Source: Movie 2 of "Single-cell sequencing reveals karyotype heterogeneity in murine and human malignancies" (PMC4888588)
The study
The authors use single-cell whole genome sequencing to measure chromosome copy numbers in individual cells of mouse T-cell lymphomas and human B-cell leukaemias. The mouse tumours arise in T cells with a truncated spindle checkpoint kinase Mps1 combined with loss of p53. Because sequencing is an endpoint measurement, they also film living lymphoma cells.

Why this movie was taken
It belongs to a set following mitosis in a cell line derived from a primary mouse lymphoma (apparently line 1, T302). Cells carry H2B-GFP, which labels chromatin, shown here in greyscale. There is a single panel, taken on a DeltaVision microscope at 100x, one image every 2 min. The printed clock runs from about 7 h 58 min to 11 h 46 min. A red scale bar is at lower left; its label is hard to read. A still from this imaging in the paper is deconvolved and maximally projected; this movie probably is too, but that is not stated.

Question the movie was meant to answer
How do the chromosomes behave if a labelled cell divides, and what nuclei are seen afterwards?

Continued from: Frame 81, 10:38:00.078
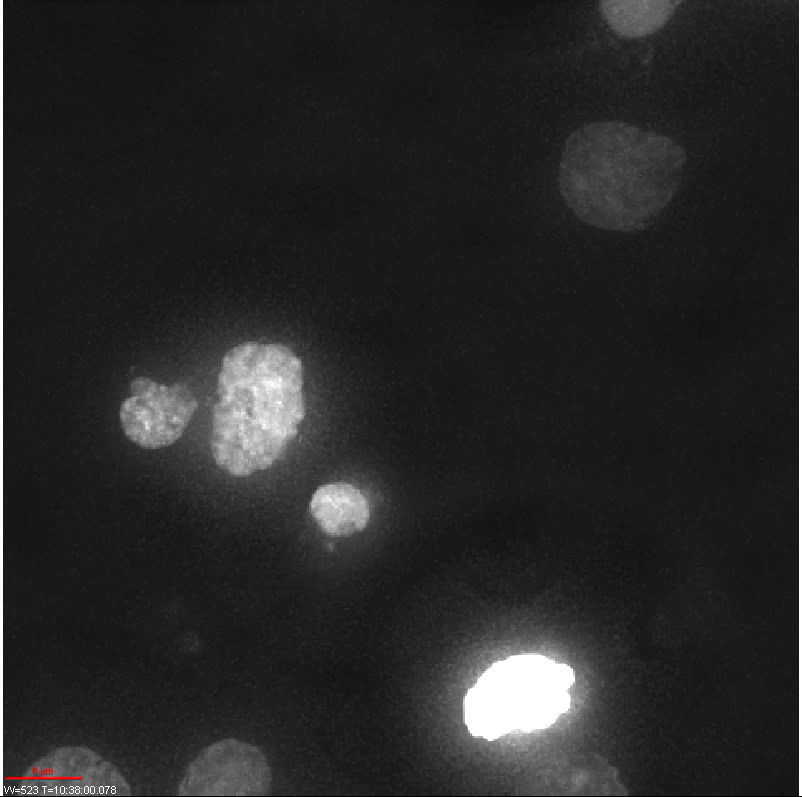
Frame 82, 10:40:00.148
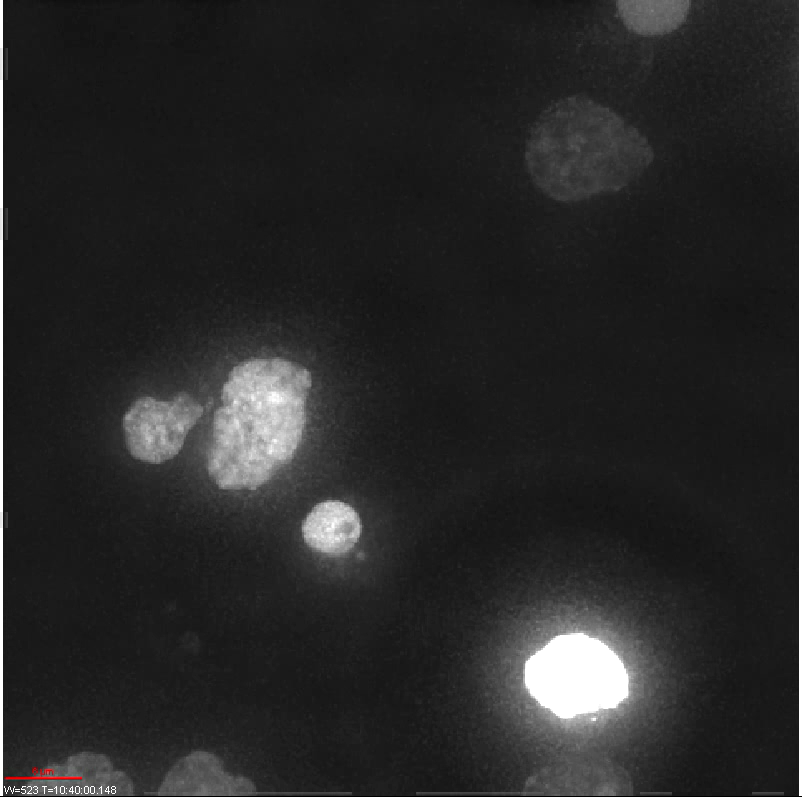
The cell's two unequal nuclei stay separate at almost the same close spacing, so they are not being driven apart as one would expect of daughters crawling away; this is compatible with a shared cytoplasm or with daughters still in contact. The smaller nucleus keeps its tapered tip toward the larger one, while the bud and cleft seen two minutes ago are no longer distinct, probably because the nucleus rotated. A faint wisp of H2B-GFP lies in the narrow gap near the tip. It could be the remains of a chromatin bridge, which would explain the taper, but it is too weak to call one. The larger nucleus keeps its scalloped outline and mottled chromatin, with no clear further decondensation.

The compact nucleus is now smoothly round with a dark hole near its edge, where a notch lay at 10:38. The notch was probably a chromatin-poor region, perhaps a nucleolus, seen in profile, which weakens the pyknosis reading somewhat. The speck beside it persists, possibly a micronucleus.

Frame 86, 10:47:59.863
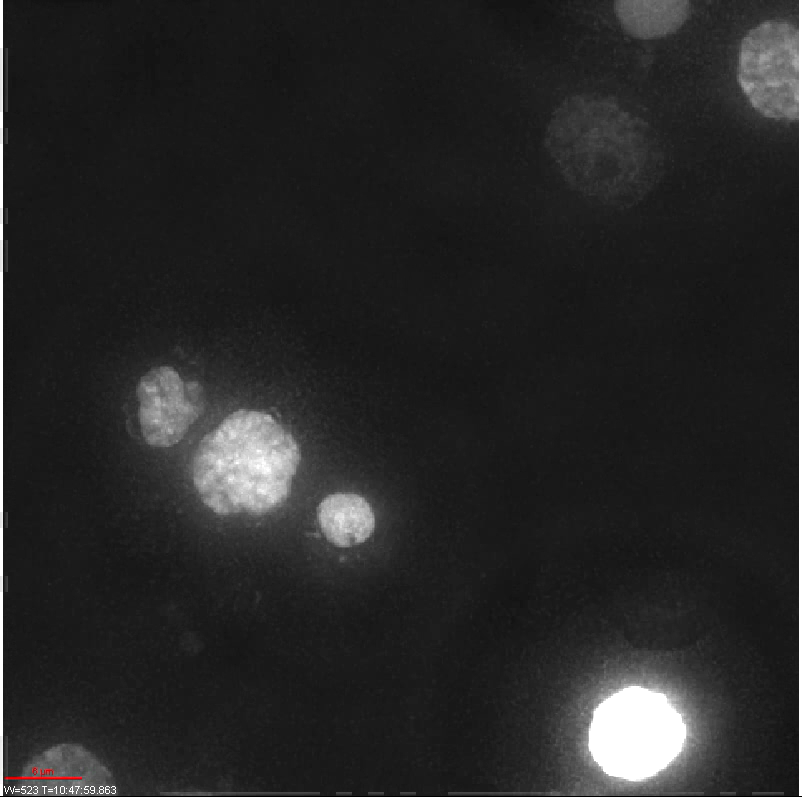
The two unequal nuclei remain separate and appear to be settling into interphase shapes, with no sign that they will fuse or move apart. The larger one turned and changed from elongated to nearly round by 10:48, keeping a scalloped edge and coarse mottling. Rounding would fit a re-formed envelope relaxing over decondensing chromosomes, but an end-on view is equally possible, as it has not clearly enlarged. The pair reoriented together and stayed close, as expected for nuclei in one cytoplasm or daughters still in contact.

The smaller nucleus's tapered tip now looks like a dimmer rounded lobe, so the earlier stretched-bridge reading weakens. Unevenly enclosed chromosomes could form such a bud, or a micronucleus pressed against it. A faint arc beside this nucleus may be a membrane bleb.

The compact nucleus keeps its chromatin-poor notch and nearby specks. The faint nucleus dimmed around a dark, probably nucleolar hole, probably drifting out of the imaged depth. The saturated cell moved away and rounded up; its chromatin remains unreadable.

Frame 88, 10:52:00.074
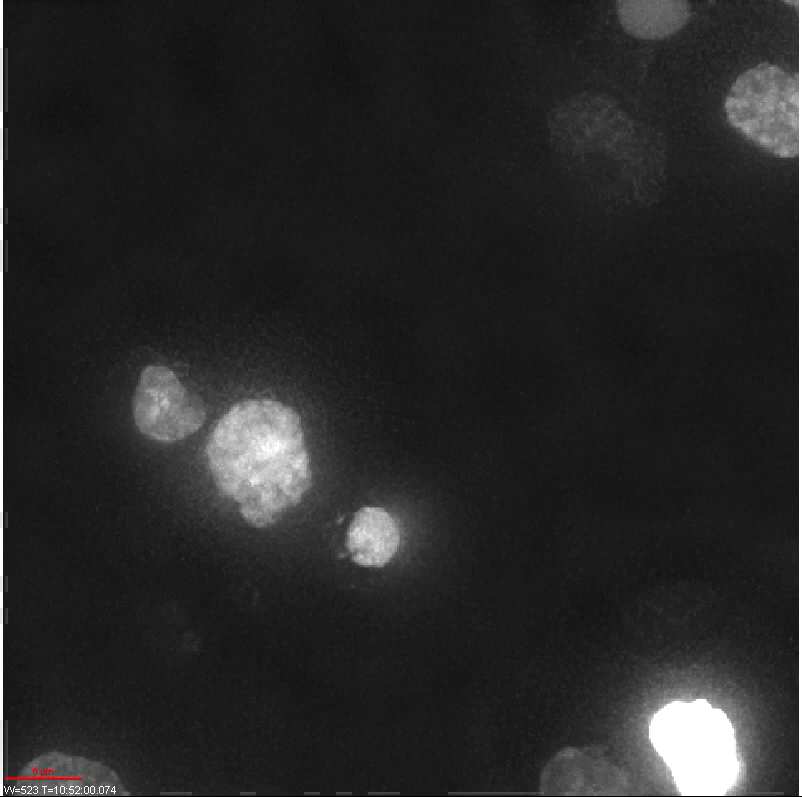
The larger nucleus is still misshapen rather than relaxing into a sphere: a knobbly bud appeared at its edge by 10:50 and by 10:52 stood out at the end away from the smaller nucleus. The round outline in the last note was therefore probably an end-on view. The bud is continuous with the main chromatin, so it looks like a nuclear lobe, perhaps from chromosomes enclosed unevenly as the envelope re-formed, and not a separate micronucleus.

The smaller nucleus regained its taper toward its partner at 10:50, then showed a broad, smooth lobe joined to its body. This favours an attached lobe seen from changing angles over a micronucleus pressed against it. The two nuclei remain close with no visible bridge, leaving cytokinesis unresolved.

The compact nucleus moved away from the pair with its specks still alongside, suggesting it belongs to a separate cell. The saturated cell went from round to irregular and elongated as it moved, probably deforming during migration.

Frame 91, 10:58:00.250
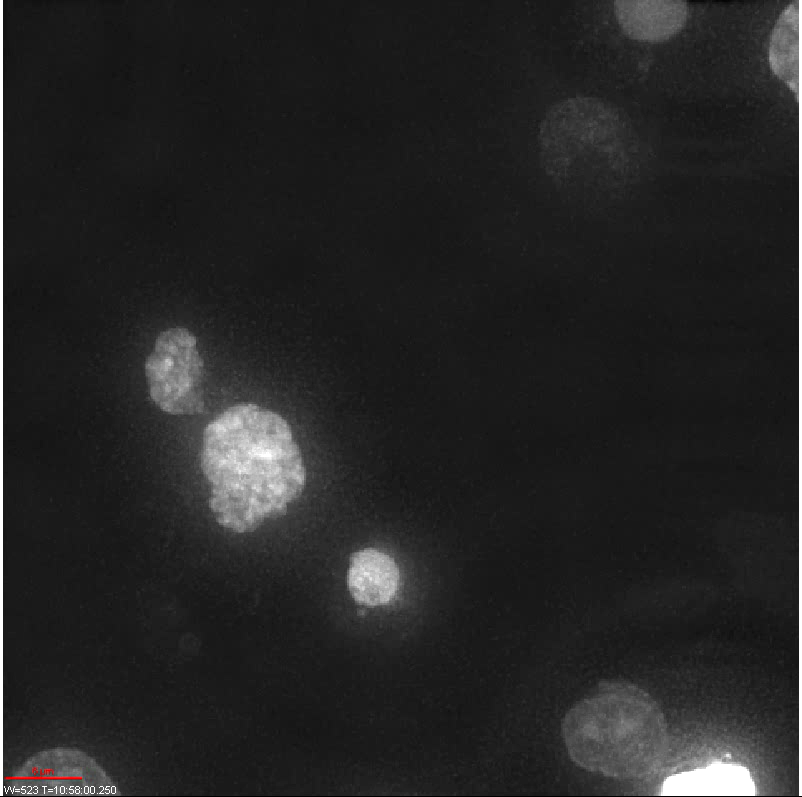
The two unequal nuclei remain separate and close together, and neither has clearly enlarged, so nuclear expansion after mitosis looks slow or limited. The larger nucleus's bud stood out to one side at 10:54, was hidden in a smoother oval at 10:56, and reappeared at 10:58 as a knobbly lobe set off by a notch. This coming and going fits an attached lobe on a rotating nucleus, probably chromosomes enclosed unevenly, more than a nucleus changing shape each time.

The smaller nucleus is now elongated and scalloped, and its dimmer lobe still faces its partner, almost reaching it at 10:58. Keeping that orientation while both nuclei turn hints at a physical link, such as a thin bridge or shared cytoplasm, but no thread is visible.

The compact nucleus moved further from the pair with a chromatin speck still beside it, supporting a separate cell. It showed a round dark hole inside its mottled chromatin at 10:54, more like a nucleolus than pyknosis.

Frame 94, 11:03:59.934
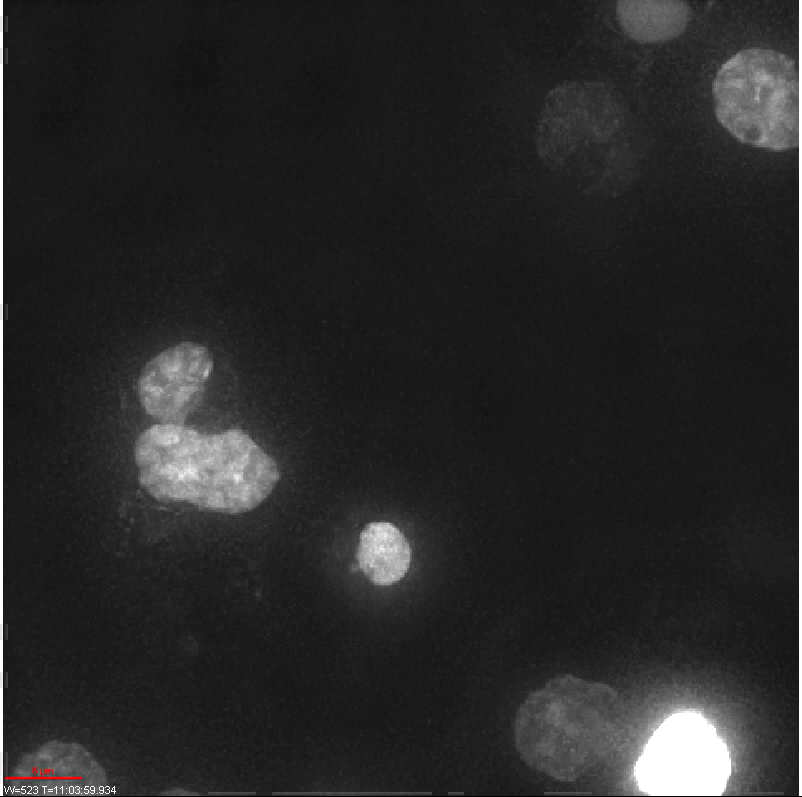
The larger nucleus now shows that it is built from two broad lobes, which supports, without proving, the idea that two chromosome sets from the three-lobed mitotic figure were enclosed together. A cleft divided it at 11:00, it looked like a scalloped oval at 11:02, and a shallow waist was back at 11:04. The changing view suggests rotation of one lobed nucleus, with continuous chromatin across the waist.

The smaller nucleus drew closer, and by 11:04 its dim, tapered tip met the larger nucleus. This strengthens the case for a physical link, perhaps a chromatin bridge, but two nuclei overlapping in projection would look the same. Faint rounded outlines in the angle between them may be cytoplasm or blebs; they do not settle whether cytokinesis occurred.

An arriving neighbour has a rounded, smooth nucleus with a dark, probably nucleolar hole, a useful contrast to the misshapen pair. The compact nucleus still carries its speck, now against its edge, possibly a micronucleus.

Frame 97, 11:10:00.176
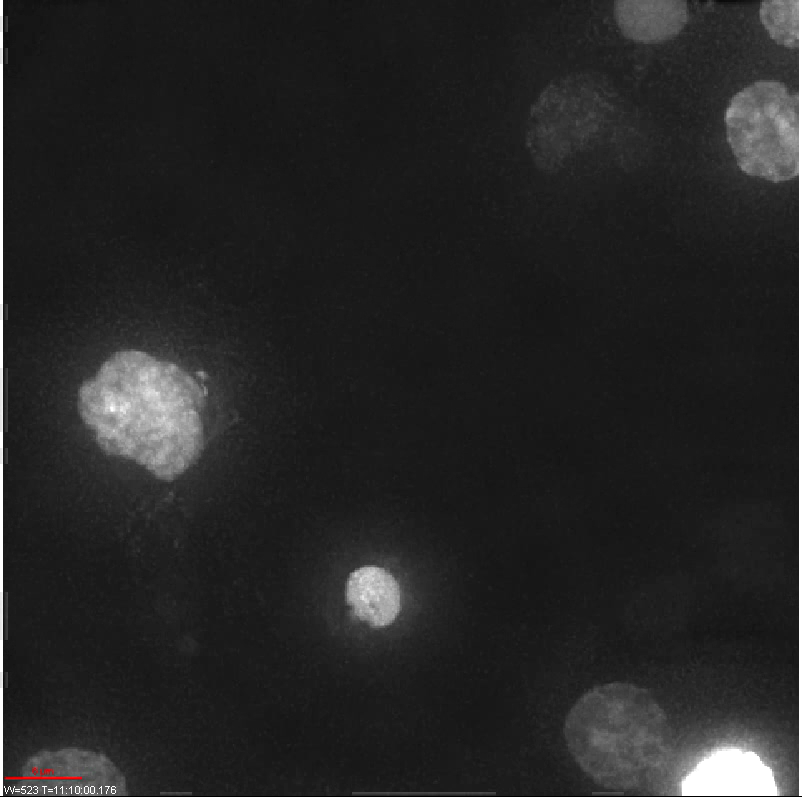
The two unequal nuclei are behaving as one unit, which makes a binucleate cell, or a single nucleus with a thin connection, more plausible than two independent daughters. By 11:06 the smaller nucleus and its partner formed a continuous three-lobed arc. By 11:08 only a two-lobed outline remained, and at 11:10 it is a broad, scalloped mass that has moved further from the compact nucleus. This is probably rotation bringing one nucleus in front of the other: the combined outline at 11:08 is little larger than the big nucleus alone, and two minutes is fast for nuclear fusion. In a maximum projection, overlap need not look brighter. Daughters pressed together could give the same view, so cytokinesis is still unresolved.

Small H2B-GFP-positive specks follow the edge of this mass from 11:06 to 11:10. They could be micronuclei or chromatin fragments left out during segregation, though debris is possible.

The compact nucleus keeps its notch and fine mottling, with no sign of fragmentation.

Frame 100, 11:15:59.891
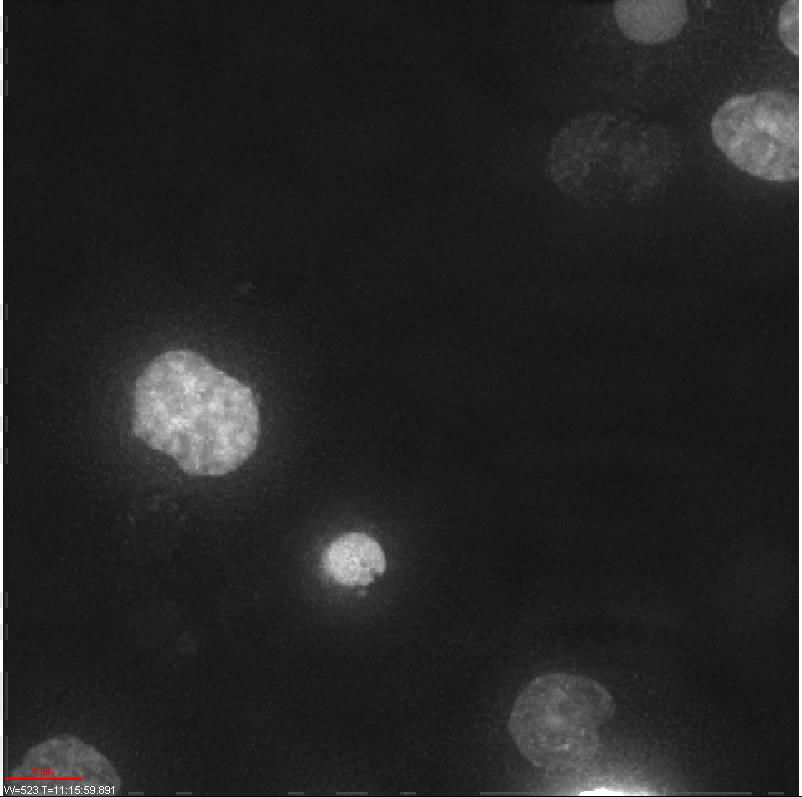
The cell's chromatin has stayed in one compact, two-lobed mass, and the smaller nucleus has not come back into separate view. Staying together through several changes of outline strengthens the case for a binucleate cell or one multilobed nucleus. The notch, deepest at 11:14, could mark where the two nuclei meet or a fold in one nucleus; stacked nuclei would merge in a projection, and daughters pressed together are still possible. The outline is smoother by 11:16 while the mottling persists, as expected if the envelope is relaxing around interphase chromatin, but the mass has not clearly enlarged.

The specks along its edge are no longer visible after 11:10. They may be hidden by rotation, so their identity as micronuclei is unsupported.

The compact nucleus keeps its chromatin-poor notch, with a faint speck beside it again at 11:14 and 11:16. The neighbour near the saturated cell went from round to deeply indented without condensing, so lobed outlines here can also come from interphase deformation.

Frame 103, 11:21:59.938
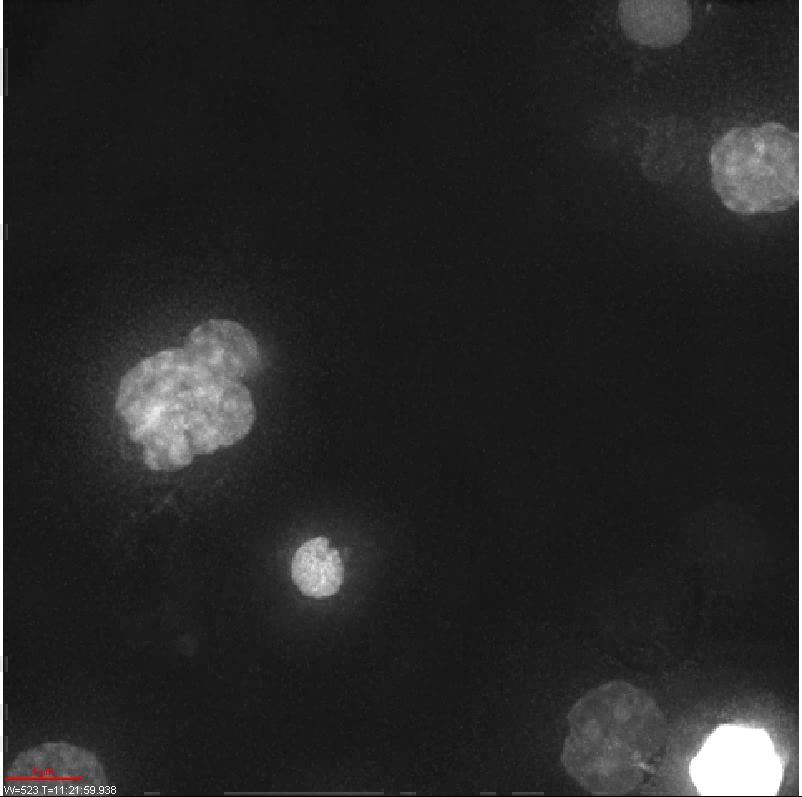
The smaller nucleus has come back into view, so the pair did not fuse; one nucleus had probably lain over the other, as suggested earlier. It emerged from the larger nucleus's edge as a shoulder at 11:18, bulged out by 11:20, and at 11:22 is a rounded, dimmer lobe with a clear boundary on both sides. It has lost its taper, which fits an envelope relaxing or a different viewing angle. Contact through this turning strengthens the case for one binucleate cell, or one nucleus with a broad connection, but daughters pressed together remain possible without a membrane marker.

The larger nucleus again shows a knobbly bud, opposite its partner, and this recurrence supports a lasting lobe, probably from unevenly enclosed chromosomes. Two tiny H2B-GFP specks lay beside the cleft at 11:20 only, possibly micronuclei or debris.

The compact nucleus's notch disappeared and returned elsewhere on its edge, consistent with rolling. The indented neighbour largely rounded up, so its deformation was reversible.

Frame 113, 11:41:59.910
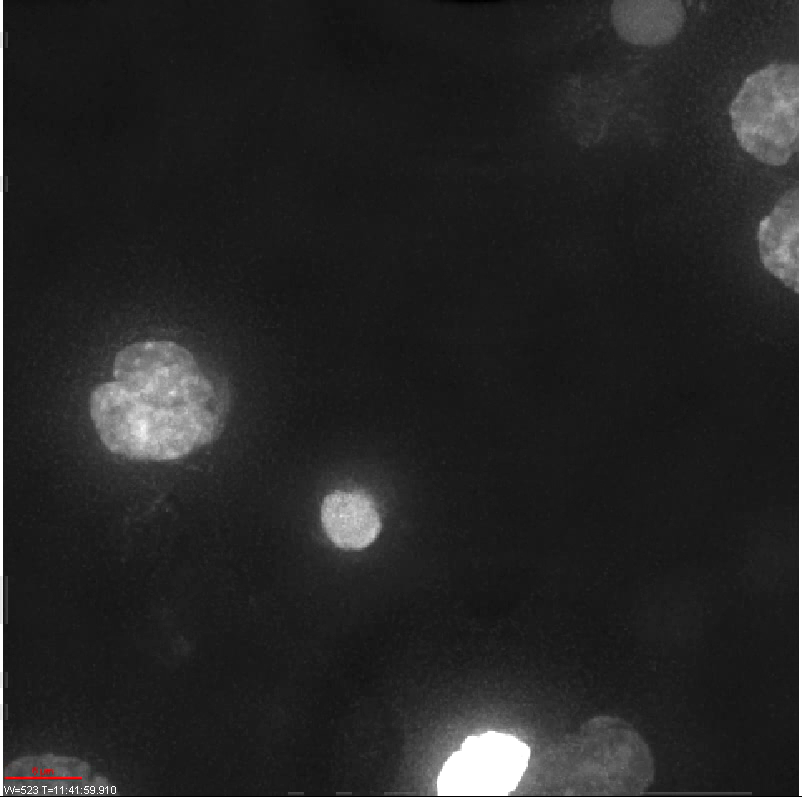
The cell's two unequal nuclei persist into interphase, about an hour and a half after mitotic exit began, and now look like separate nuclei lying against each other. At 11:28 a narrow dark gap ran between them along most of their border, which weakens the last note's option of one nucleus with a broad connection; a thin link where they still met cannot be excluded. The smaller nucleus then slid across its partner's edge, and by 11:42 partly overlaps it. Remaining together through this turning fits a binucleate cell, but daughters pressed together are still possible.

The larger nucleus stays lobed: its knobbly bud looked flatter after 11:26, but at 11:34 a notch set off a broad rounded lobe on its flank beside the smaller nucleus, and at 11:40 that flank was crumpled. Rotation of an unevenly shaped nucleus explains this better than an envelope relaxing into a sphere. Small bright foci in both nuclei are probably chromocentres, the clustered pericentromeric heterochromatin typical of mouse interphase nuclei. Neither nucleus is fragmenting, so the cell has so far survived this unequal segregation.

The compact nucleus's notch was absent at 11:34, back at 11:38 and gone again from 11:40, probably as the nucleus rolls. It remains intact after almost four hours but has not enlarged, and its H2B-GFP has fallen to about half, so a slowly degrading dead cell stays as likely as a small living nucleus.

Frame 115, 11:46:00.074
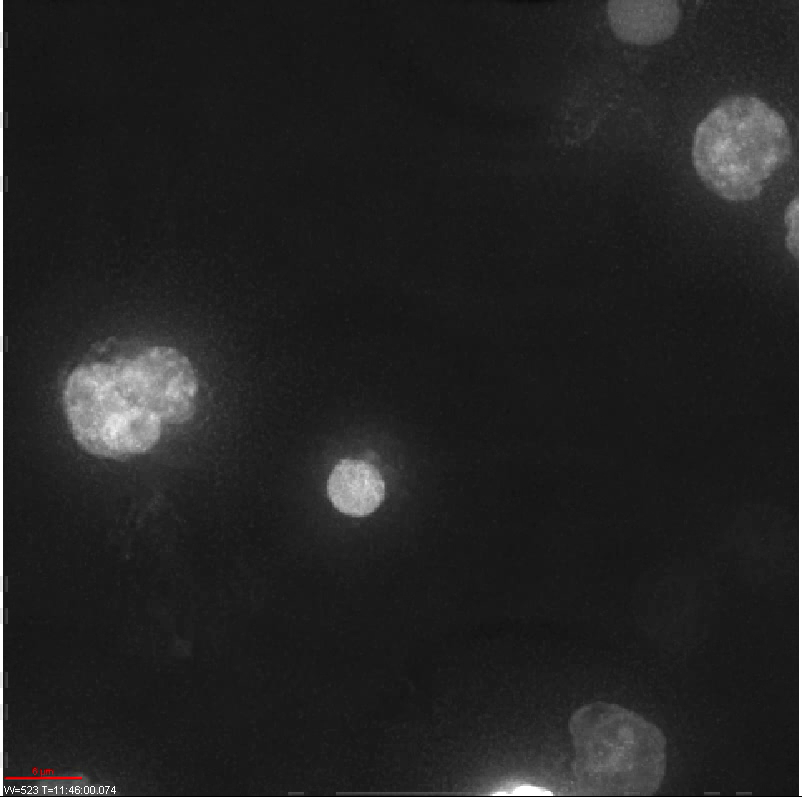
The lymphoma cell ends the movie with its two unequal nuclei intact and still pressed together, so what it has left after about two hours in mitosis is a misshapen, lobed pair rather than two matching daughters. As the pair turned, the dimmer, smaller nucleus shifted from lying over its partner to bulging from its side at 11:46. A rounded lobe with a dark, possibly nucleolar hole stands out on the larger nucleus, supporting uneven enclosure of chromosomes. Faint ring-like bodies along its edge at 11:46 could be small micronuclei, but blebs or debris are as likely after one frame.

If the nuclei share a cytoplasm, the cell has probably become near-tetraploid; if they are daughters, both are probably aneuploid. H2B-GFP alone cannot decide, nor show which chromosomes went where.

The compact nucleus is round and unfragmented, with a faint body beside it. The neighbour near the saturated cell became indented again without condensing, so lobing alone does not prove missegregation.

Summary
H2B-GFP shows how these T-lymphoma cells pack and segregate their chromosomes. The spindle checkpoint normally delays anaphase until every kinetochore is attached; truncated Mps1 weakens this delay, and p53 loss lets aneuploid cells keep cycling.

One cell was already condensing its chromosomes at 07:58 and probably lost its nuclear envelope at about 08:08–08:12. It then stayed in mitosis for nearly two hours, its chromosomes shortening and reshuffling without a lasting, narrow plate. A rosette became a rough bar by 09:56, then a bent, V-shaped mass by 10:04, with probable membrane blebs from 10:02. From about 10:04 the chromosomes coalesced, forming three connected lobes at 10:10–10:18, which suggests multipolar or otherwise disorganised segregation. Mitotic exit left a large curved nucleus and a smaller body, partly bounded by a dark border at 10:24 and clearly separate by 10:32–10:34. The larger covered about three times the projected area of its partner, with about four times the H2B-GFP signal. Both nuclei decondensed, stayed close while turning, overlapped repeatedly, and were intact and pressed together at 11:46. The compact neighbouring nucleus neither divided nor fragmented but lost about half its signal.

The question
Partly answered. One cell went through mitosis, and its chromosomes segregated abnormally: after a long delay (08:12–10:04) they clumped into connected lobes (10:08–10:18) without a clean two-way anaphase. In another cell of the same set, filmed for its lagging chromosome (Additional file 11), the plate split into two groups within about two minutes, so a clean anaphase would have been visible here. Afterwards there were two unequal, misshapen nuclei, clearest at 10:34–10:38 and again at 11:28, when a dark gap separated them; they were touching or overlapping at 11:04 and 11:46. The unequal partition is well supported, although area and brightness are only rough guides to DNA content. Without spindle or membrane markers, this movie alone does not show whether the spindle was multipolar or whether cytokinesis failed. Additional file 14 follows the same cell for longer and is captioned tetraploidisation followed by cell death, which favours failed cytokinesis and one binucleate cell. Lagging chromosomes, a bridge and micronuclei are not established, and chromosome identities cannot be read.

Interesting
1. The cell delayed anaphase for nearly two hours despite truncated Mps1. In human cell lines, half of the cells start to furrow about 18–26 min after envelope breakdown, and within 10–12 min when Mps1 is inhibited [PMC2858645]; the cell in Additional file 11, already condensed when filming began, entered anaphase 28 min later. Some checkpoint signalling may remain, perhaps responding to persistent attachment errors, but a spindle defect or light stress could contribute. The delay is clear; its cause is uncertain. Filming many cells at lower light, with or without an Mps1 inhibitor, and tracking cyclin B1 and Mad2 would test this.

2. Three connected chromatin lobes, preceded by a V-shaped array, led to two unequal nuclei, and the larger nucleus later looked two-lobed (11:00–11:04). Two sets from a tripolar segregation may have been enclosed together. Confidence is low to moderate, because indented interphase neighbours show that lobing has other causes. Labelled tubulin and centrosomes would test it.

3. The unequal nuclei stayed together through repeated turning for over an hour, suggesting one binucleate, near-tetraploid cell. In the longer film they remain together for about five more hours, until the chromatin fragments and then collapses into a bright ball between about 16:48 and 17:02. Confidence is therefore moderate to high, although adherent daughters are not formally excluded. It suggests that this genome doubling was not tolerated for long, but one cell, filmed for hours, cannot separate the effect of aneuploidy from light damage. A membrane marker, and single-nucleus sequencing of such pairs before death, would test sharing and chromosome content.

